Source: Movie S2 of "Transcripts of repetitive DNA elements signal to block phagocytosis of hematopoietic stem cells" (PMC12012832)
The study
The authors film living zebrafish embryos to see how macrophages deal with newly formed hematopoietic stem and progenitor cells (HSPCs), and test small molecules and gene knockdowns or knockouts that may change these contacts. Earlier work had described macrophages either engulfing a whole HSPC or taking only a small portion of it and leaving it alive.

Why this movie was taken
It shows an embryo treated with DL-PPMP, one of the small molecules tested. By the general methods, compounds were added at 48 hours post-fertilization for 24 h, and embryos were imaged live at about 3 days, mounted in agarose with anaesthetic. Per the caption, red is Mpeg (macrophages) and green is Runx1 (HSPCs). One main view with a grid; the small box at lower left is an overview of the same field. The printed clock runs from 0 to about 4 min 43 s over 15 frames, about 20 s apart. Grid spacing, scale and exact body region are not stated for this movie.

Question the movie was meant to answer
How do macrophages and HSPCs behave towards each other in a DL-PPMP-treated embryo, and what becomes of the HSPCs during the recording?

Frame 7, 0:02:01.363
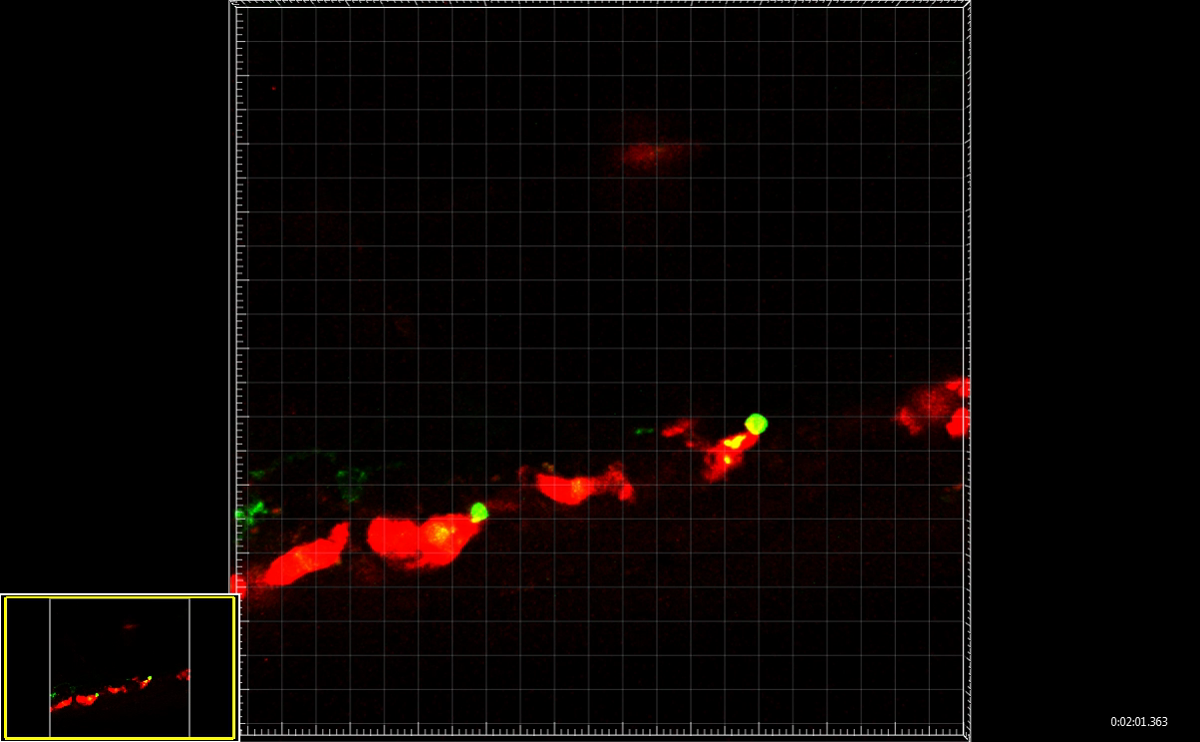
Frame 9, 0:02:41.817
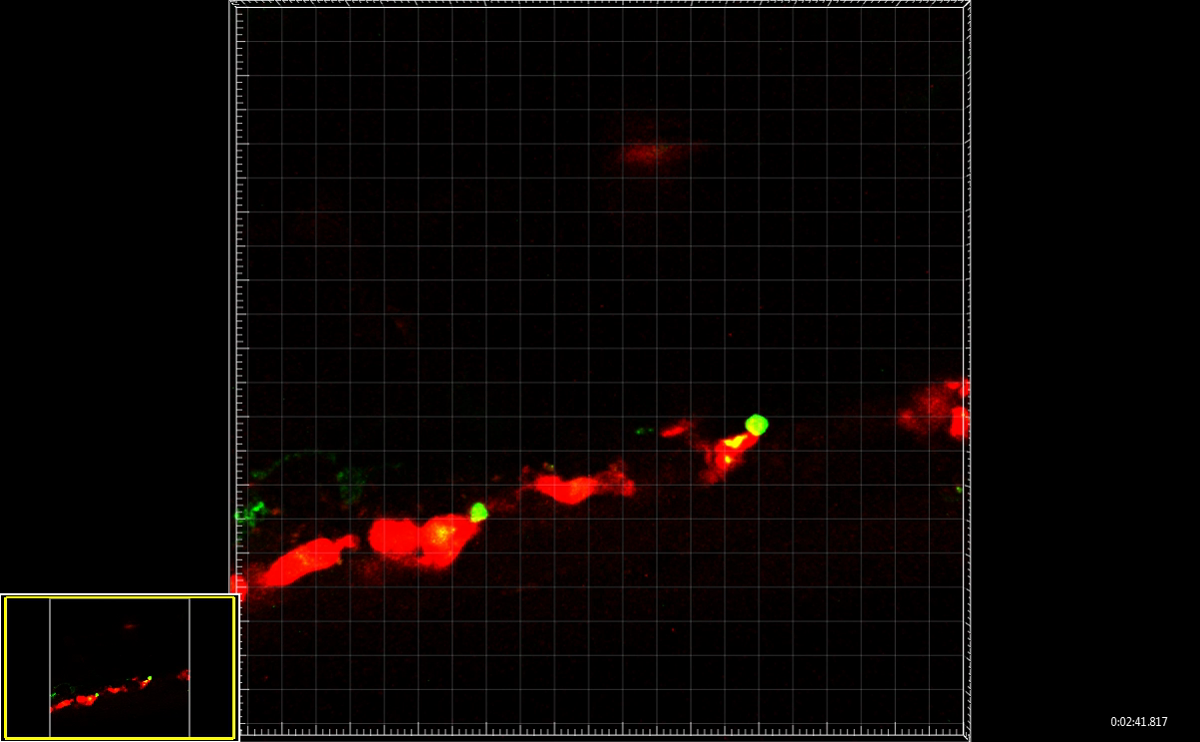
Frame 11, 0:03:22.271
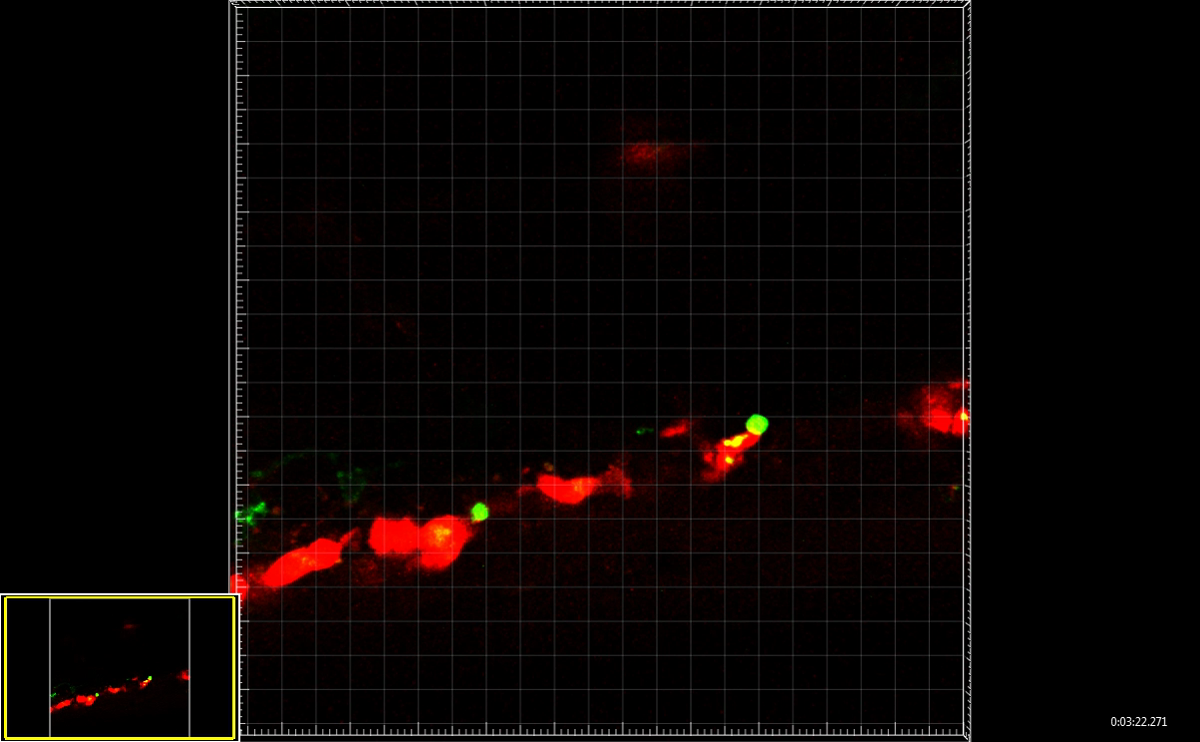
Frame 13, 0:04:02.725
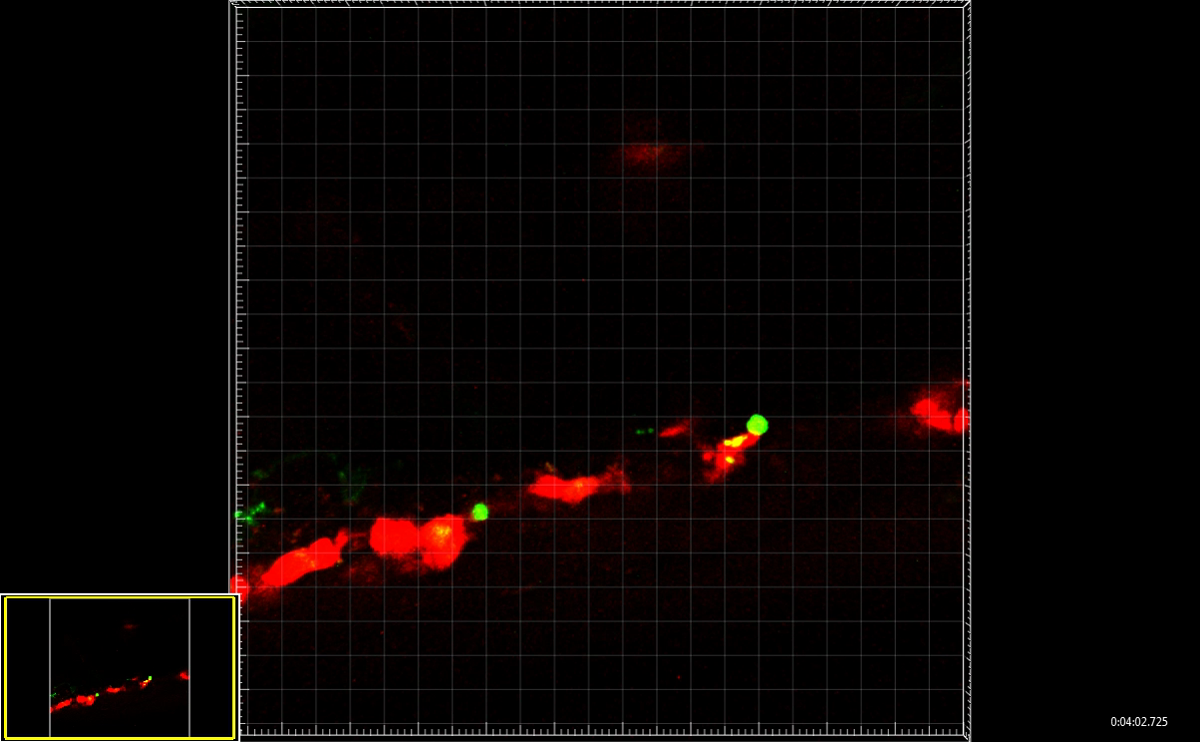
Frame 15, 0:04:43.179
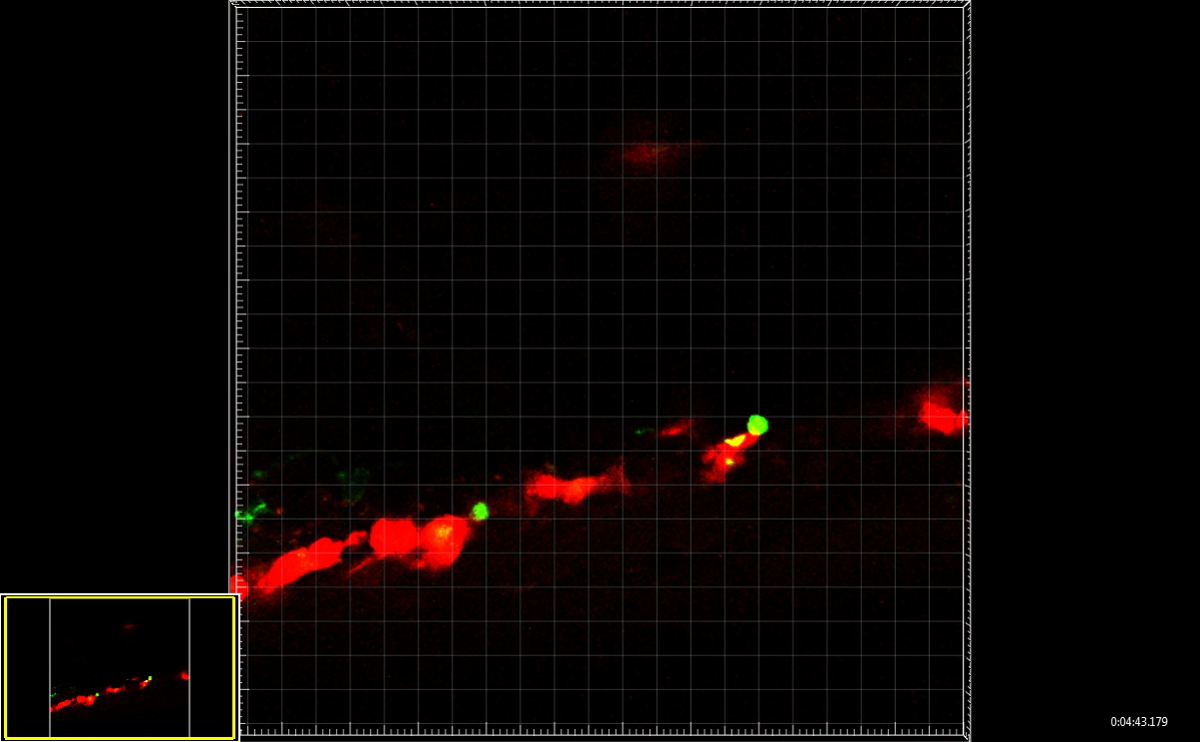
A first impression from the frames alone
A macrophage already holding Runx1 material backs off a round Runx1 body and leaves it in place. Seen: bright Mpeg overlap with the smaller body narrows over the early frames, then the sharp macrophage edge withdraws, leaving a gap bridged only by faint Mpeg. The body does not follow, and an internal Runx1 patch remains in the nearer lobe. Established: removal of a small piece that spares the HSPC has been described by earlier work cited in the background. Inference: this could be the release phase after piece-taking, which would be a measurable end point of the contact. It could also be a pause on a thin tether, and the body could itself be a leftover piece. No piece is seen being taken. It contrasts with the compact macrophage, which keeps its body throughout, so contacts within one embryo differ in outcome.

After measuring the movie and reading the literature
Macrophage tip pulls back, then creeps forward again
In one drug-treated zebrafish embryo, the bright front of one of two macrophages measured pulls away from a round blood stem cell-like body without dragging it along, but a faint bridge remains and the front has started coming back by the end of the film, so no completed release is shown.

Macrophages in the zebrafish embryo can swallow a new blood stem cell or take a small portion and leave it alive. The first reader proposed that one macrophage, already carrying Runx1 material, backs off a round Runx1 body, perhaps the release that ends piece-taking.

What the film cannot test comes first: there is no 3D distance, nuclear or viability marker, scale, vehicle partner movie or later footage. The count is one retreat among two contacts measured in one embryo.

The backing-off is real. The bright Mpeg edge touches the body through frame 9; a gap of 11-13 pixels opens by frame 12 at the brighter cut-offs. The other pair stays in contact in all 15 frames, most other edges of this macrophage move little, and whole-image drift is about 0.2 pixel. The body stays behind, shifting about 3 pixels away.

A completed separation is not shown. The gap narrows to 6-9 pixels by frame 15 and closes at the lowest cut-off in frames 13 and 15. With full correction for fading, the dimmer cut-off shows a gap only in frame 12, while the brighter one still shows it in frames 11-15. Gap Mpeg never falls below about six times background.

Piece-taking was not seen either. The internal Runx1 patch dims by 59%, against 48% for faint green elsewhere. The body seemed to lose its contact side when measured from a fixed centre, but after removing drift it shrinks almost evenly, 28% along the contact and 21% across it, or 16% and 12% with fading corrected. I withdraw that lead; dimming, leaving focus or true shrinkage would all fit. The contrast with the compact macrophage is real for contact, but red over its body also falls, 190 to 116.

The best reading, by inference, is a brief withdrawal of a protrusion inside a longer contact. Earlier work reports contacts up to 45 minutes, repeat contacts and cells left intact after a small portion is taken. The source paper captions the movie as facilitating grooming, yet scores most DL-PPMP contacts as long contact in Fig. 2A and fig. S3E; Fig. 3G gives grooming about half. No figure viewed describes withdrawal, bridge or return. In culture, target protrusions pulled into macrophages can retract without visible pinching.

No other movie gives a matched test; S6 loosely shows contacts ending, by eye. Cause, mechanism and any DL-PPMP effect are untested. What remains is one small, partly reversible case of a known behaviour.

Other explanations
1. Release phase after grooming (about 20%). For: Runx1 material already inside, body left in place, caption says the compound facilitates grooming, body becomes smaller. Against: no piece seen crossing (0 events), internal patch dims, shrinkage is nearly even rather than on the contact side, the bridge persists and the tip returns.
2. Turning, z-shift or 3D overlap making a gap in projection (about 10%). For: one projected view, fading in both channels, near-even shrinkage of the body would fit it leaving focus, and the compact pair also loses red over its body. Against: the other edges hold and the other pair keeps gap 0.
3. The body is a leftover or dying fragment (about 8%). For: smaller body, shrinking, no viability marker. Against: compact round shape, near the size of the other body.
Bleaching alone is rejected for the frame 10-12 retreat (gap up to 11 px at scaled threshold 220), but it can account for much of the apparent gap at the dimmer threshold and at the end.

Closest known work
Nearest: PMC9524573 (opened as passages): zebrafish macrophages contact HSPCs for up to 45 min, classed as prolonged contact, grooming (HSPC intact, small portion taken) or dooming, with repeat contacts. Same: cells and a spared body. What is left as new: only the 20 s detail of a tip retreating, staying bridged and partly returning, in one contact.
PMC12012832 (source, opened): counts outcomes including no-transfer contacts; no separation timing found.
PMC13253326 (opened as passages): in culture, a target protrusion pulled into a macrophage can retract without detectable vesicle pinching, possibly abortive. Differs: target's protrusion, culture.
PMC3022012 (opened as passages): macrophage trogocytosis of antibody-coated B cells with reversible uropods. Differs: antibody-driven cell lines.

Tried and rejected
First crops and masks missed the body; redone. Embryo drift: whole red image registers within about 0.2 px. Tip bleaching as sole cause of the retreat: rejected at the bright threshold. My own lead, contact-side loss of Runx1 signal: withdrawn, because drift-free widths shrink nearly evenly. New Runx1 transfer: not seen, internal patch dims. Contrast with the compact pair: contact does differ (gap 0 throughout), but loss of red overlap is shared, and 4:43 is too short to call different outcomes.

